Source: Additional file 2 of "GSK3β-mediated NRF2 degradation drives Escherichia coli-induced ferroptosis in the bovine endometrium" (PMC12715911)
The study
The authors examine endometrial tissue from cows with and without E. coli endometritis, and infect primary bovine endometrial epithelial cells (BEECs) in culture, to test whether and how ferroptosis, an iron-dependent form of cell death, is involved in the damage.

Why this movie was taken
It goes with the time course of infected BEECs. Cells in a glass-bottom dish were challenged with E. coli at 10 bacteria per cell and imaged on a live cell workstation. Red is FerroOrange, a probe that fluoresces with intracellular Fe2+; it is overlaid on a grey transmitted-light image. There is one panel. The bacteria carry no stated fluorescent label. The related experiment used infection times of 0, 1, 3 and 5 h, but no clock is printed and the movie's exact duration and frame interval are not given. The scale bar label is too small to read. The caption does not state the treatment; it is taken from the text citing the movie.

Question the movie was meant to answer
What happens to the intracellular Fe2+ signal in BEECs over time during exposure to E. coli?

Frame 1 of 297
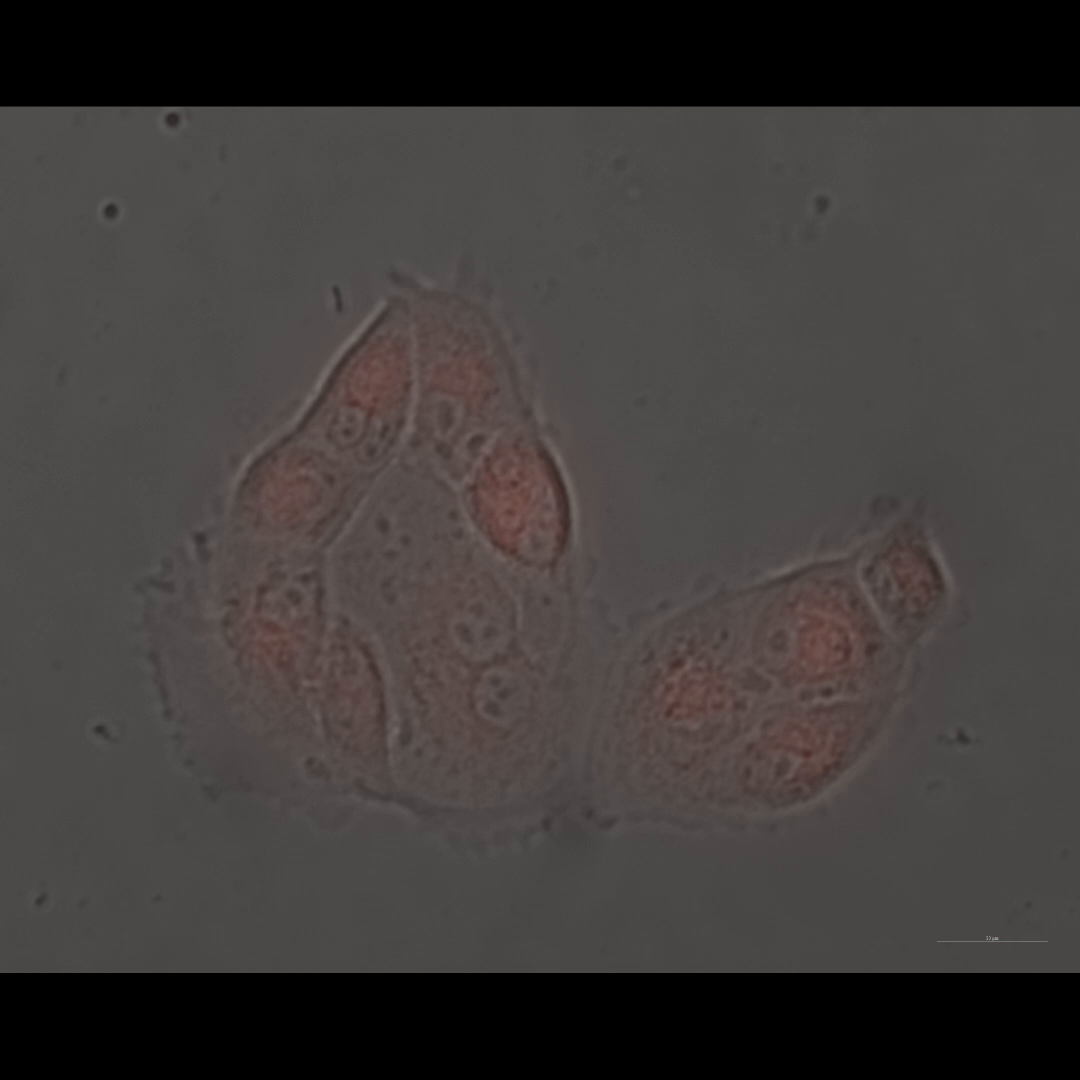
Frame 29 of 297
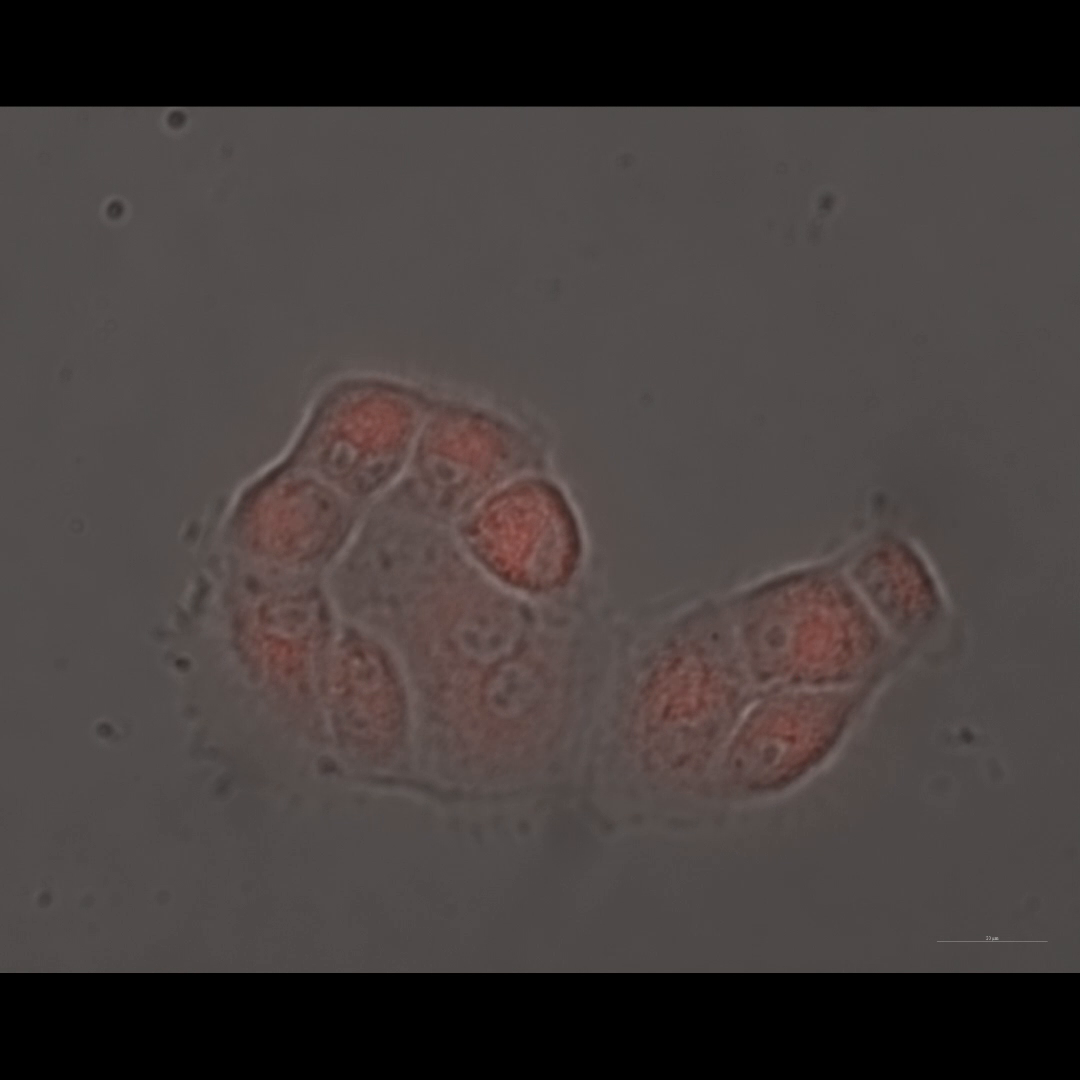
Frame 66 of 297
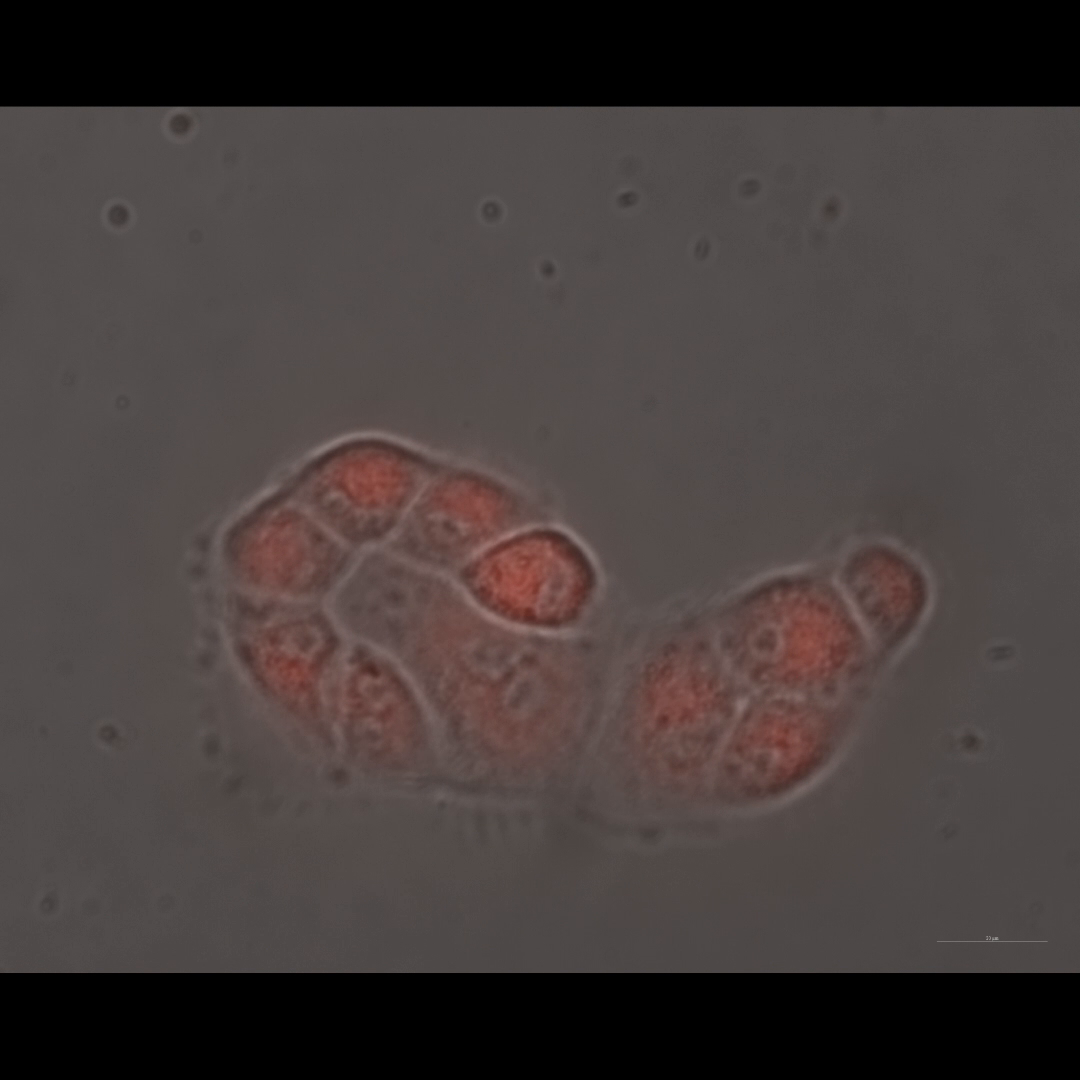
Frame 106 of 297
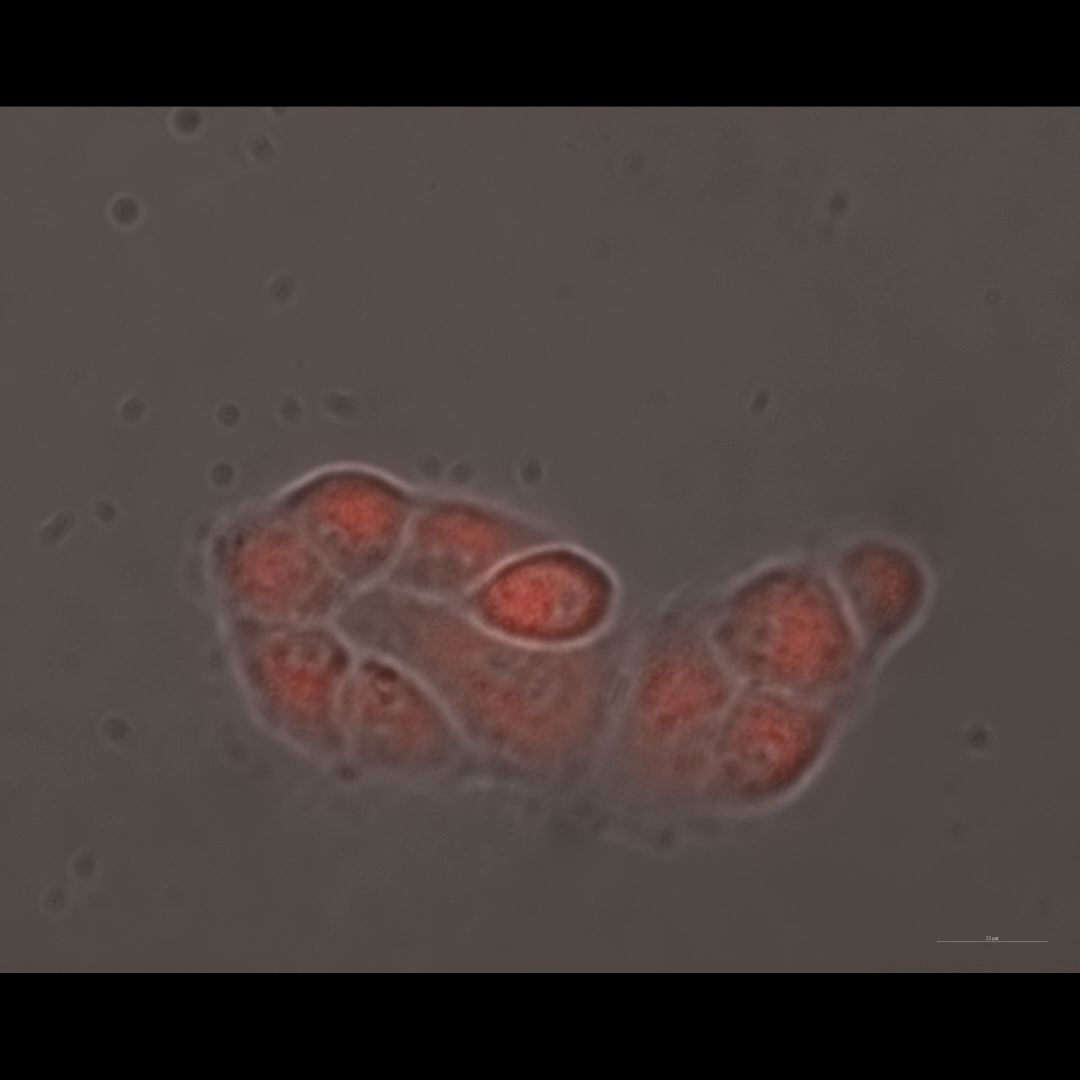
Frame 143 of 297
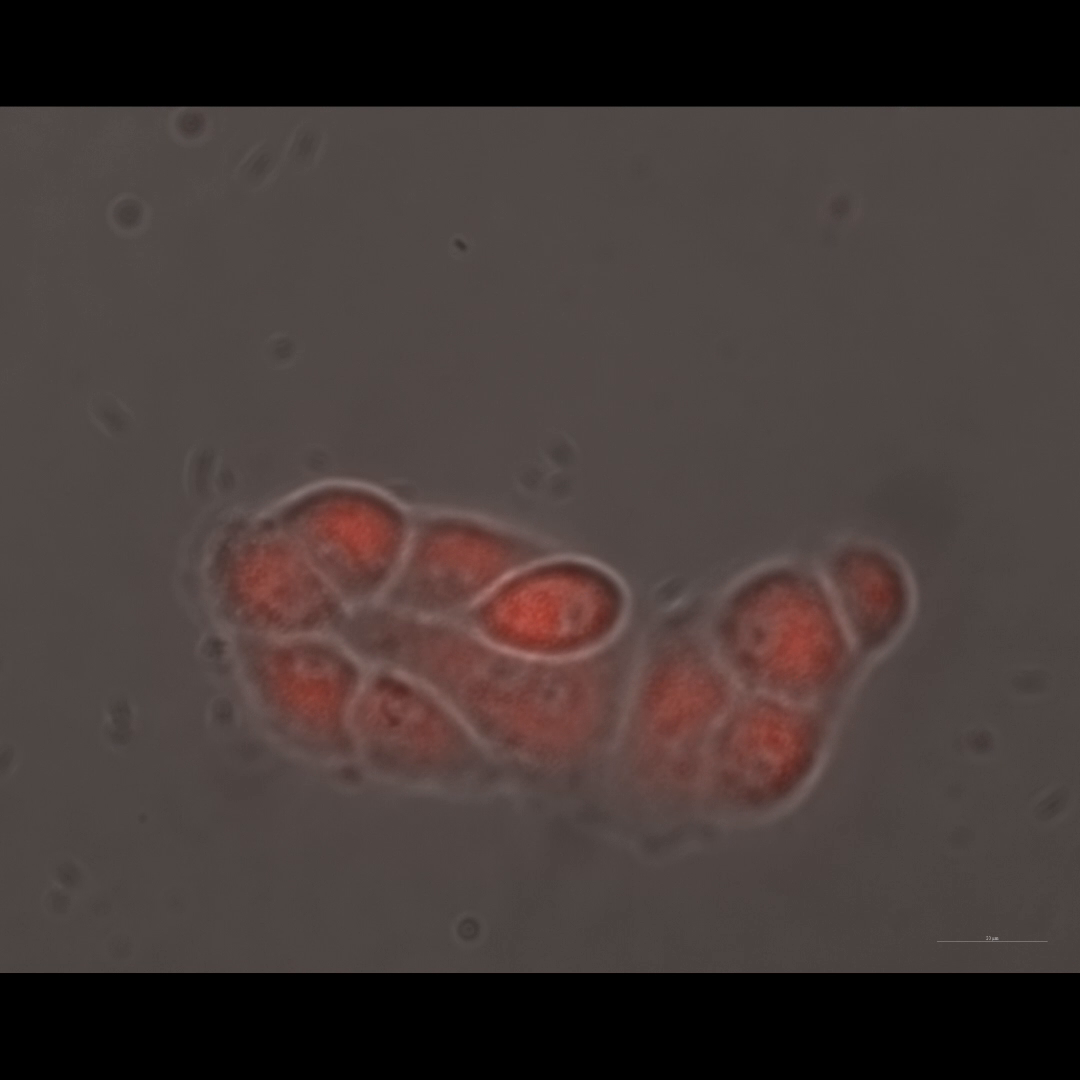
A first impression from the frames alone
Retraction and Fe2+ signal rise both start while few bacteria are visible, and the later bacterial increase brings no obvious acceleration. Seen: the tip is still extended at frame 9 and withdrawn by frame 17, and FerroOrange is already rising, while only a few probable bacteria are in view. Bacteria increase clearly only after about frame 175, yet the signal continues its steady climb. Inference: the trigger may be soluble (LPS, secreted factors, iron chelation), may have acted before filming began, or may be unrelated to infection, such as light, medium change or probe loading. Contraction and iron rise may share an upstream cause, or contraction may itself raise the signal.

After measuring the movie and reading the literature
Iron-dye rise starts before visible bacteria multiply
In one film of infected cow womb-lining cells, the cells pull in and all nine tracked cells brighten with an iron dye from the first images, well before the bacteria in view multiply; without an uninfected film, the cause is untested, and slow accumulation of the dye is the simplest explanation for the early brightening.

The test that would settle the cause, an uninfected dish with the same dye and light, does not exist in this paper. What follows is one movie, two islands and nine tracked cells.

Seen. The file holds 62 real images, about 6 min apart if the clock on the paper's stills spans the movie. The larger island's tip is already withdrawing between the first two images, so the start was not filmed. All nine cells brighten from the beginning: 1.32-1.83-fold by frame 24 and 1.60-2.26-fold by about 1 h. Mobile bacteria average 13 in view until about frame 168, then increase about 7-fold. The reader's order of events therefore holds in this field.

The rise is not steady. Island slopes are 2.5-6 times higher at the start than in the middle, and nine of nine cells rise faster in frames 4-24 than after frame 196, though one only slightly. The statement that later bacteria bring no acceleration is mixed: four of nine cells speed up, two do not change and three slow down. Cell rounding confounds this.

Untested. A dye still entering cells and being converted would brighten from the first image whatever iron did. The chemistry of this probe class fits (FerroOrange's membership is established knowledge). The paper's kit assay finds Fe2+ nearly flat at 1 h and doubled at 3 h. I give dye loading about 45% as the main source of the early rise here.

Several results speak against it. The paper's four-sample dye curve is roughly linear, about 1.25 at 1 h, and does not show this fast start. Methods describe a 30 min stain after treatment. Time zero relative to infection is not stated. The signal does not plateau. Early changes in focus or thickness coincide with the rise. Uninfected cells are dimmer at the 5 h endpoint, so infection does matter by then.

Lateral contraction alone is not enough: four of four right-island cells moving only 3-8 px still brighten 1.32-1.45-fold. Thickening is not excluded. Retraction may reflect handling, light, a soluble toxin, for which a Caco-2 precedent exists, or bacteria out of focus. Few visible bacteria in a thin optical slice does not mean few present.

The paper plots the rise and shows the retraction without comment in the passages read. What remains new is a small remark on timing; it identifies no trigger.

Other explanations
1. Soluble bacterial signal before growth. For: HlyA-containing supernatant alone damages Caco-2 barrier, and HlyA+ infection changes membranes within 30 min. Against: toxin production by this strain was not established in what I read; kit Fe2+ flat at 1 h. About 0.25 as main driver of early red. No supernatant test exists.

2. Bacteria already present but out of focus. At MOI 10 a ~11-cell field stands for roughly 100 bacteria, mostly above the focal plane (inferred from MOI). Visible count is a poor dose measure, so the reader's contrast is weak. About 0.1 as separate driver of early red. Rivals 1 and 2 together share the 0.5 for retraction.

3. Handling, light or temperature settling. Retraction is already under way in the first interval. No direct evidence either way; about 0.5 for retraction.

4. Contraction, thickening or focus raises dye per pixel. For: the cell near the tip rises most (1.83-fold, moved 35 px); edge contrast rises early. Against lateral concentration: 4 of 4 right-island cells, moving 3-8 px, still rise 1.32-1.45-fold, and integrated red rises 45% while the thresholded mask grows 12%. The right island is not motionless (bright-field correlation 0.56 between first and fourth images), so thickening is not excluded. About 0.15 as main cause.

5. Display artefact. Stepped background tint is real, but there is almost no saturation and 9 of 9 cells rise after local subtraction. About 0.05.

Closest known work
Nearest: PMC12715911, the source (opened): plots the same Fe2+ rise, with stills of the same field. Left as new: only the remark that, in this one field, retraction and dye rise precede the increase in visible bacteria.
PMC8402498 (opened): HlyA+ E. coli alters Caco-2 membranes within 30-60 min; sterile HlyA supernatant damages the barrier. Same early soluble idea; different cells and strain, no iron in passages read.
PMC13700894 (opened): review; LPS alone raises Fe2+ and causes ferroptosis in mammary epithelial cells. No minutes-scale imaging in passages read.
PMC11872927 (opened): E. coli yersiniabactin promotes ferroptosis and iron accumulation in gut epithelium; cells sampled at 8 h.
PMC5603896, PMC12091573 (opened): N-oxide Fe(II) probes turn on by deoxygenation; no infection.
PMC10537325 (opened): warns that thiols may reduce such probes.
PMC12379171 (opened): no match for FerroOrange.

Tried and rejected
Dark-blob bacterial counter counted filopodia and debris; replaced by a mobile-blob counter, still high in the first images and not hand-validated. Texture outline and apex tracking jumped, dropped. Raw slopes biased by background steps, so stable intervals used. Correlation of starting brightness with early rise (r 0.70 and 0.82) not used: cells rising by similar folds give it automatically. Lateral contraction as sole cause rejected by 4 of 4 right-island cells. My first version said no acceleration in the right island and a 2.5-5-fold slowdown; per cell, R_left does accelerate, and the slowdown range is 2.5-6. One mistyped paper id. Searches for FerroOrange infection time-lapse and light controls returned no matching study.

